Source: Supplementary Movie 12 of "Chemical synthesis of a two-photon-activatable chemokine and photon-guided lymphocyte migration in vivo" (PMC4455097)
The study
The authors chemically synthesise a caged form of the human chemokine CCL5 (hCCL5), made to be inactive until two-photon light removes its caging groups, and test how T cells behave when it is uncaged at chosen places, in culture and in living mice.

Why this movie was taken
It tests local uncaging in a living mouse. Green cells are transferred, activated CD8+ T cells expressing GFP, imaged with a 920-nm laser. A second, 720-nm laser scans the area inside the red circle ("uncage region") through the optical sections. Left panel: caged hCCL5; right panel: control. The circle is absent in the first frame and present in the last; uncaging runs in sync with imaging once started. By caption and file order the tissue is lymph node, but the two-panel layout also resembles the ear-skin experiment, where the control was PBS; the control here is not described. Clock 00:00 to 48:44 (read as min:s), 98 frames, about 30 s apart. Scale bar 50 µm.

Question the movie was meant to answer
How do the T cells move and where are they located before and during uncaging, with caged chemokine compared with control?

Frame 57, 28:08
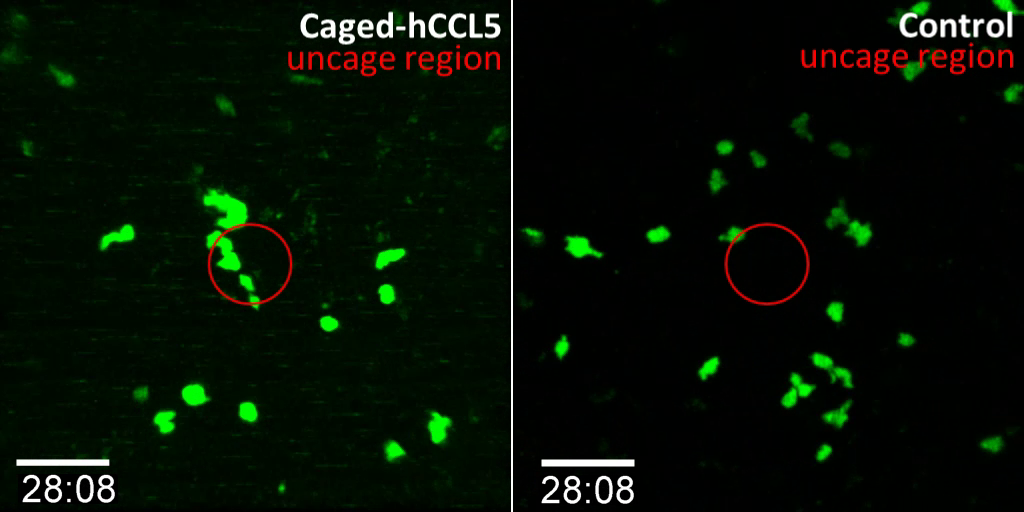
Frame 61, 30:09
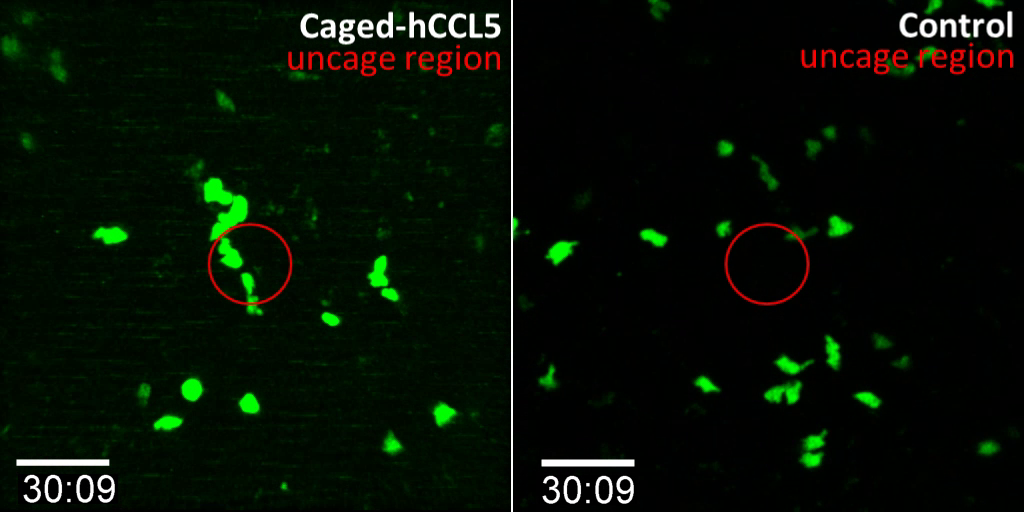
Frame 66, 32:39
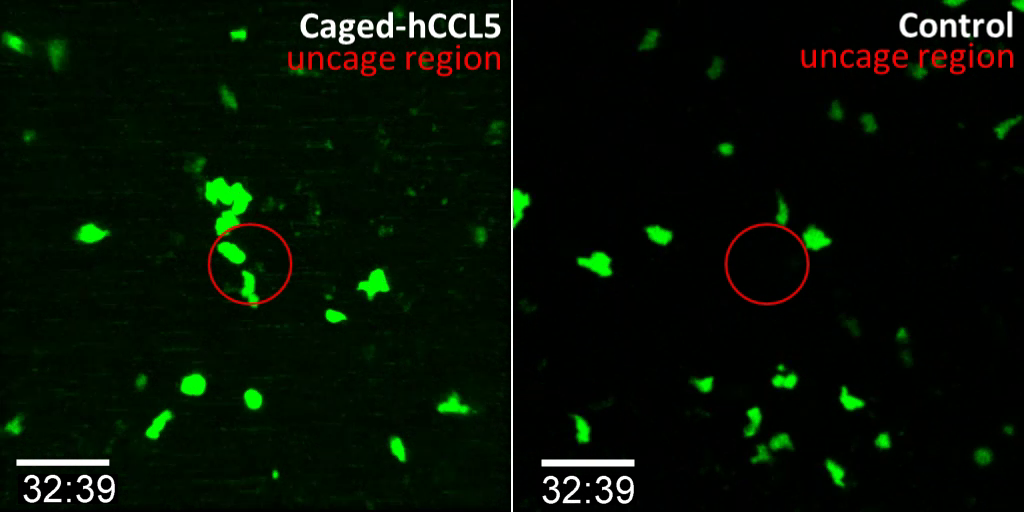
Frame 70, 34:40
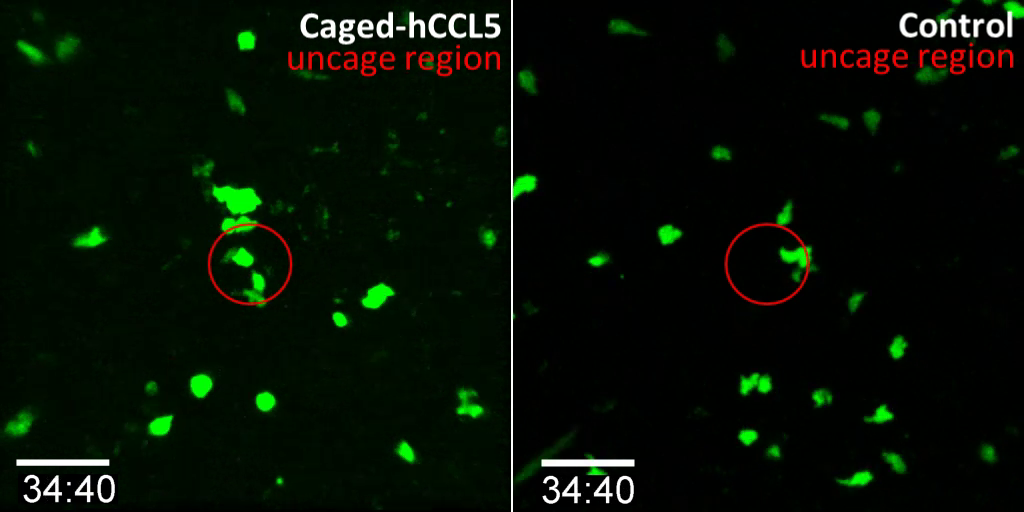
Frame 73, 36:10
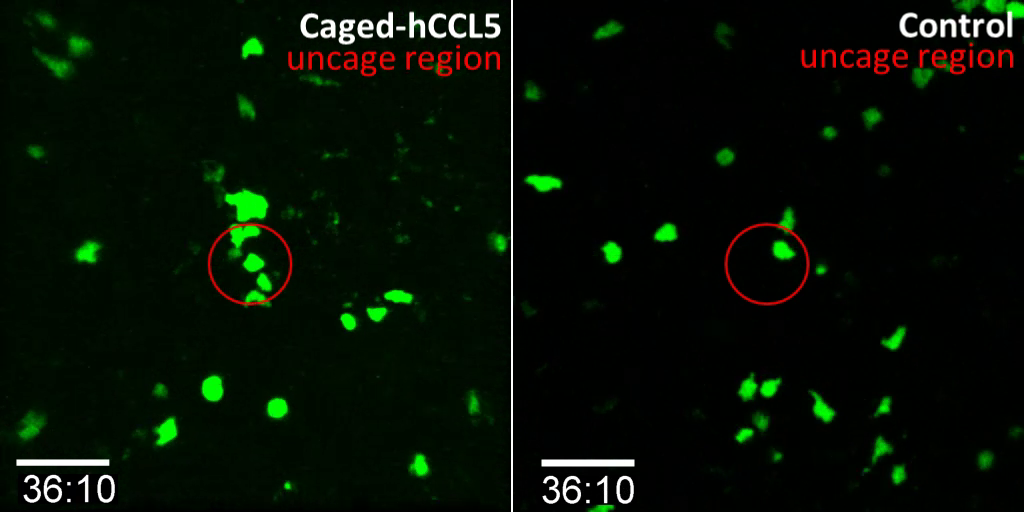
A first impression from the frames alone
T cells form a long single file that extends beyond the light-exposed region. Seen: by 40:12-48:44 the bright cells lie nearly end to end in one line through the region, and other cells above and below lie close to the same axis, while the region's other half stays mostly empty. No comparable lasting file appears in the control. Established: T cells follow stromal fibres and vessels. Inference: a linear host structure, perhaps one that also holds CCL5 on heparan sulfate, could shape the group more than a radial gradient does. Chance and cell-cell adhesion remain possible.

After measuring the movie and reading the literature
Light-attracted T cells formed a short row
In one mouse lymph-node movie, five to eight T cells that gathered at a lit spot settled into a short narrow row, but the tissue slid 25-30 µm under the light, cells farther out were mostly no better aligned than chance, and similar rows appear in another movie's control, so no hidden guiding structure is shown.

No label shows fibres, vessels or bound chemokine, and this experiment has no replicate movie, so the proposed cause cannot be tested directly; the indirect tests do not favour it.

What is seen: five to eight T cells near the uncaging circle settle into a row about 85 by 29 µm. A hands-off search finds such five-cell chains in 12 of 38 sampled frames after onset, none of 11 before, and none of 38 in the paired control. The row is uneven: near the circle the length-to-width ratio exceeds 5 in 4 of 9 late frames and falls to about 1 at frames 93-98 when flanking cells arrive. A rotation test of the core is below 0.05 in only 1 of 14 frames, although random points seldom look so narrow.

The longer line, with cells above and below, is not established. Outer cells on the row's axis exceed chance in 0 of 9 frames with a narrow strip; a wider strip gives p = 0.036 once and 0.057 twice, and a whole-field strip test 0.027 once, uncorrected.

Tissue movement matters. It slid about 30 µm up in frames 22-66, less certain early on, then 25 µm down and right by frame 84, agreed by four quadrants. The row moves with it in three of three intervals. The circle stays fixed in the image, so in tissue the light covered y 304-439 while the row spans 284-441; most of the upper clump (66%) had been lit, a lower cell less so (39%). This accounts for much of the apparent extension but not for the narrowness: the footprint is nearly as wide as it is long, and drift-swept random points rarely match.

Of eight tracked cells that moved near the circle, three travelled within 33° of the later axis, about what uniform directions give, and five crossed it. Cells throughout the caged panel slowed by half. That slowing froze a small chance arrangement is inference.

Elsewhere, chains appear in 6 of 39 frames of the ear-skin caged panel, 1 of 48 of the line-uncaging caged panel, and 21 of 48 of that movie's denser control, including a touching row lasting frames 85-118. Rows thus occur without the caged treatment, though not in this movie's own control.

Figure 4f shows the row without comment; the supplement adds nothing in vivo. Known work warns of drift in lymph-node imaging and describes CCL5 filaments on cultured endothelium. What is new is one described row in one field. I give the guiding-structure reading 10% and rate interest low.

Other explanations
1. Linear host structure (vessel, reticular fibre, lymphatic), with or without bound CCL5: about 20%. For: narrow core survives drift correction; a row in the Movie 11 control would fit a structure that needs no uncaged CCL5. Against: no linear signal in the boosted green channel; 5 of 8 moving cells travelled across the later axis; outer cells on-axis above chance at 17 px in 0 of 9 frames. Decisive test (labelled structures) cannot be run.
2. Cell-cell adhesion or contact with an unlabelled cell: about 12%. For: cells touch end to end here and in the Movie 11 control. Against: cells came separately from several sides. Not tested directly.
3. Laser damage or scar: about 6%. For: background median rises from 2 to 12-14 and puncta appear after uncaging, slowing is field-wide. Against: puncta lie mainly right of the ring and form no line; this movie's control shows no row, although it is marked as lit in the same way.
4. Pure drift artefact without accumulation: about 2%; cells enter the region in tissue coordinates.

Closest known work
Nearest opened: PMC4455097 (source): same field, same accumulation, row visible in Fig. 4f; what is left is only a description of the row and the drift under it.
PMC4334969 (opened at passages): CD8+ T cells in lymph node; states that drift is a major problem that can mimic directed migration and proposes measuring it with passive autofluorescent particles. Same pitfall and similar remedy; no uncaging and no rows.
PMC4367157 (opened at passages): CCL5 forms heparan-sulfate-dependent filaments on cultured human endothelium. Bears on the first reader's idea; subcellular filaments, no lymph node, no T cell rows.
Not opened, abstracts only: PMC11216747 (heparan sulfate and CCL5 gradients), PMC2933709 (reticular network as lymphocyte pathway), PMC9715433 (T cells crawl in perivascular channels of lymph-node venules).

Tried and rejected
Phase correlation on clipped images was dominated by moving cells; replaced by masked correlation of static puncta over several lags, with quadrant and synthetic-shift checks. One drift run returned nothing. Drift sweep alone rejected as the cause of narrowness. My first statement that no outer-cell test reached p below 0.05 was incomplete: one wider-strip test did (frame 73, 0.036), and so did one 230-px strip test (frame 98, 0.027). The Movie 11 control row was first found by eye; the hands-off scan agrees but does not force all hits to be the same row. Control-panel drift and depth drift were not measured.

